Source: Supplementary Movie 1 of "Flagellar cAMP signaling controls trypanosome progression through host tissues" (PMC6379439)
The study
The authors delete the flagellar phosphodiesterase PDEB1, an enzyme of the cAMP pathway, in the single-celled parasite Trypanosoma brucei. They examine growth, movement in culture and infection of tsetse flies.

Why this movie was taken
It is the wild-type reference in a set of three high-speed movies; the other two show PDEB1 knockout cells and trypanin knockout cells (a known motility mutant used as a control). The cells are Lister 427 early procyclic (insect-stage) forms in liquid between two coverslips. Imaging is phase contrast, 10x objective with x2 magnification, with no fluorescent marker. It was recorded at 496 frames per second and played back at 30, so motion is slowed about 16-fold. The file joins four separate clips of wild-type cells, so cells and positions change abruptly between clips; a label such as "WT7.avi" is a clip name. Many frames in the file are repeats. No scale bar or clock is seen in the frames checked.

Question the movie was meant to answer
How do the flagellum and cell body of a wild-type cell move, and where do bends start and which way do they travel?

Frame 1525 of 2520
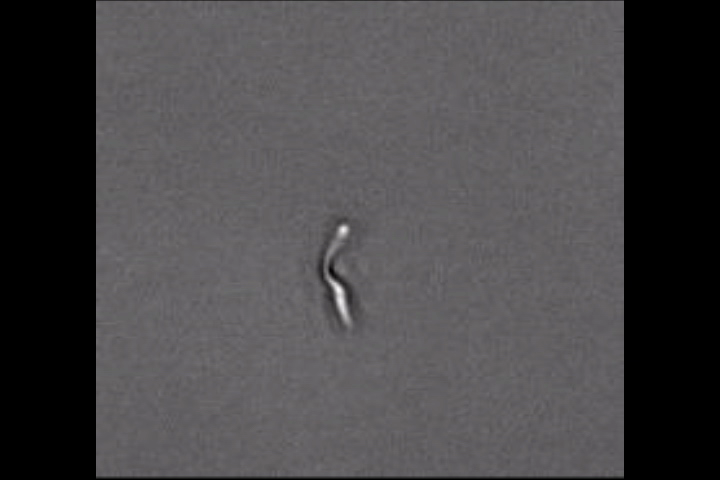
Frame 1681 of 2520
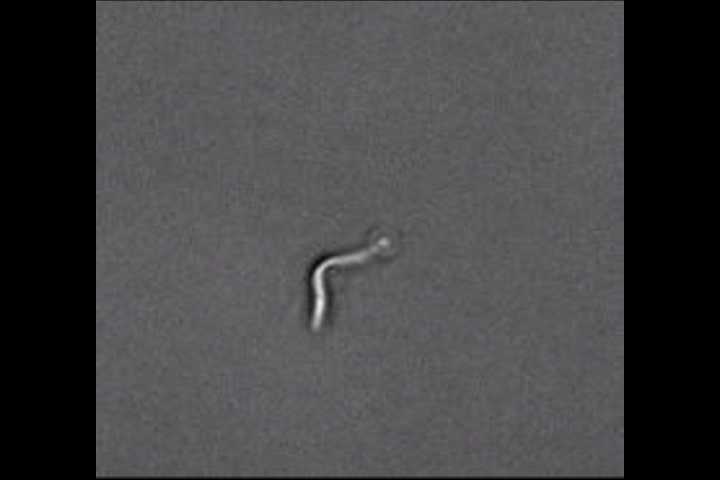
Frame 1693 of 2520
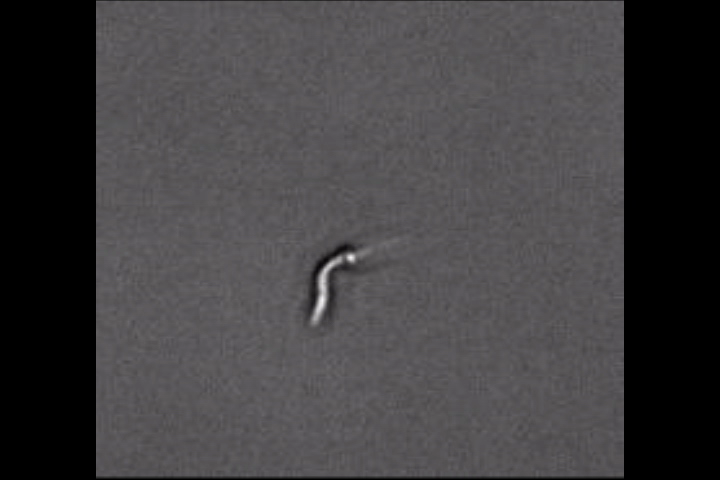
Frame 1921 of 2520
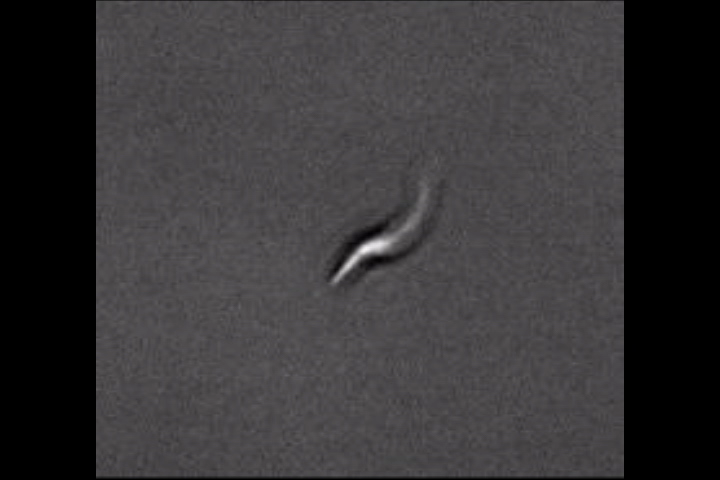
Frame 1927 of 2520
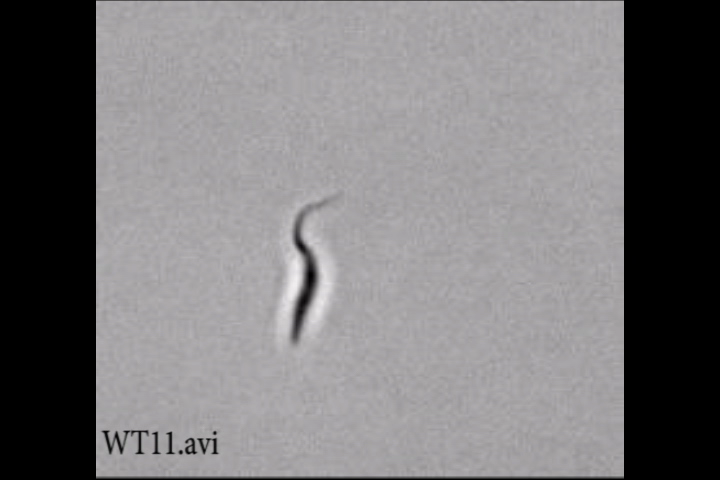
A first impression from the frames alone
A full run-stall-turn-run sequence with no visible beat reversal. Seen in frames: the cell swims forward, stalls with its rear two-thirds in an S, and holds a one-sided anterior hook. That hook deepens into a mid-body bend (1559, 1628, 1681), the rear swings into line (1764), and the cell swims off on a new heading. Bends that can be followed start at the tip throughout. Established: procyclic tumbling is described as a locked proximal curve plus a base-to-tip distal beat, so reversal is usually linked to reorientation. Inference: a held one-sided curvature bias, with waves stopping at the hook, may be enough to steer. Steering and reversal would then be separable flagellar states. This matters for reading the PDEB1 knockout, because a turning defect need not be a reversal defect. The distal beat is coarsely sampled because many file frames are repeats.

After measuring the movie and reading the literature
Trypanosome turns with no visible sustained beat reversal
One wild-type trypanosome stopped, held its body bent for about a third of a second and left about 55 degrees off its old course, and wherever the beat of its free flagellum could be resolved it ran in the usual forward-swimming direction, although part of the stall could not be resolved.

Not settled first: the direction of the flagellar wave through the whole stall. The curvature lag test, clear in both runs, is not significant in any stall window. The start of the stall could not be fully traced, a slow proximal bend drifts outward for part of it, and no clip gave a known reversed beat as a control. A brief reversal is therefore possible.

What is seen is one turn by one wild-type cell. It swims upward, stalls, holds a one-sided bend averaging about 92 degrees, and leaves about 55 degrees to the right (rear heading 94 to 39 degrees; bend near zero before and after). Kept frames all differ, so it is not frozen footage. Kymographs show travelling bands in both runs and two nearly fixed bends between them; the hook creeps rearward as the cell straightens.

During the stall part of the flagellum points along the optical axis and appears as a bright spot. It moves towards the hook in the early window (7 steps in, 2 out, p 0.012) and the late one (10 to 4, p 0.013), but not in the middle one (5 to 6). In the four clearest cycles, picked after looking, all four run inward. Linking every spot gives 29 inward, 15 outward and 8 still. The beat is thus tip to base where it can be read, and unresolved elsewhere. A second wild-type cell, WT11, holds the same posture with a tip-to-base beat in its last 13 frames (0.86, p 0.007), but an earlier window is null and the clip ends before it turns.

One PDEB1 knockout cell also locks and turns. Its lag sign is negative in the stall and also in later forward swimming, where that makes little sense, while by eye its kink moves inward. Its direction is left open. No comparison of turning frequency between genotypes was made.

That the held curve steers the cell is inference. Simulation in PMC6737910 makes it plausible, since a 90-degree mid-cell bend gives a tight circle. Rolling and coverslip contact may contribute.

The source paper reports the normal tip-to-base waveform and population tracks; Fig. 2 and Supplementary Fig. 3 show no turn. PMC6737910 already describes the locked bend, with reversal in every tumbling cell, and PMC9536576 already argues that asymmetry matters more than direction. What remains is a single wild-type turn with the lock and no visible sustained reversal. The first reader's description stands; "bias alone is enough" is not shown.

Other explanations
(1) Known tumble: locked curve with reversed distal beat, at least for part of the stall (PMC6737910). For: same locked bend of about 90 deg; onset traces failed; middle window null; slow proximal bend drifts outward. Against: spots inward in the early and late windows, and about 25 Hz rather than about 5 Hz. 20% as the main mode; a brief reversal 40-50%.
(2) Rolling of a fixed bent cell in projection. For: projected length falls from 174 to about 125 px. Against: one sign for about 150 frames and a lasting 55 deg heading change. 20% as main cause of the changing hook, 5% for the whole turn.
(3) Coverslip contact as trigger. For: flagellum end-on to the optical axis, two coverslips. No z data. About 25%, compatible with the main account.
(4) Repeated-frame or codec artefact. Kept frames all differ. Under 3% for the turn; 5-frame aliasing remains a limit on wave direction.

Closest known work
Nearest: PMC6737910 (opened). Tumbling procyclic cells lock the proximal half in a curve of about 90 deg for ~100 ms while the distal half beats; simulation says such a bend turns the cell. All its tumbling cells had a reversed beat (proximal half locked in 75%, n=28). Left as new: one wild-type turn with the same lock and distal waves running inward in the windows that can be resolved.
PMC9536576 (opened): argues from TbLC2 lines that beat asymmetry, rather than direction, underlies tumbling, and says forward-beat or static asymmetry could reorient cells; reversal is still its proposed switch. The concept is therefore already in print.
PMC3499580 (opened): bloodstream forms turn by a few base-to-tip beats and superimposed waves.
PMC5570225 (opened): a procyclic cell in the fly halts, reverses its beat and leaves on a new path.
Abstracts only: PMC3358310 run-and-tumble tracks; PMC7595685 and PMC5110981, Leishmania base-to-tip turning and cAMP-induced reversal; PMC12136433, T. brucei swimming model.

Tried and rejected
First tracing threshold failed, replaced. Single-period fits explain little over the whole cell in the stall (mean R2 0.2-0.36); the outer-spot series fits a period of 21 frames with R2 0.32. FFT is weak in the stall and null in the KO (0.43-0.50). The lag test works in WT10 and WT11 runs but not in the WT10 stall, is null in TPN KO, and gives a sign at odds with forward swimming in the KO, so KO direction is dropped. Spot skewness was significant only in 1546-1621 (p 0.014), where step counts were null. Frames between kept ones cannot be viewed. WT11's hook cycle looks like about 13 frames, faster than published rates at 2 ms per frame, so it may be undersampled. Seven literature searches, open papers only.

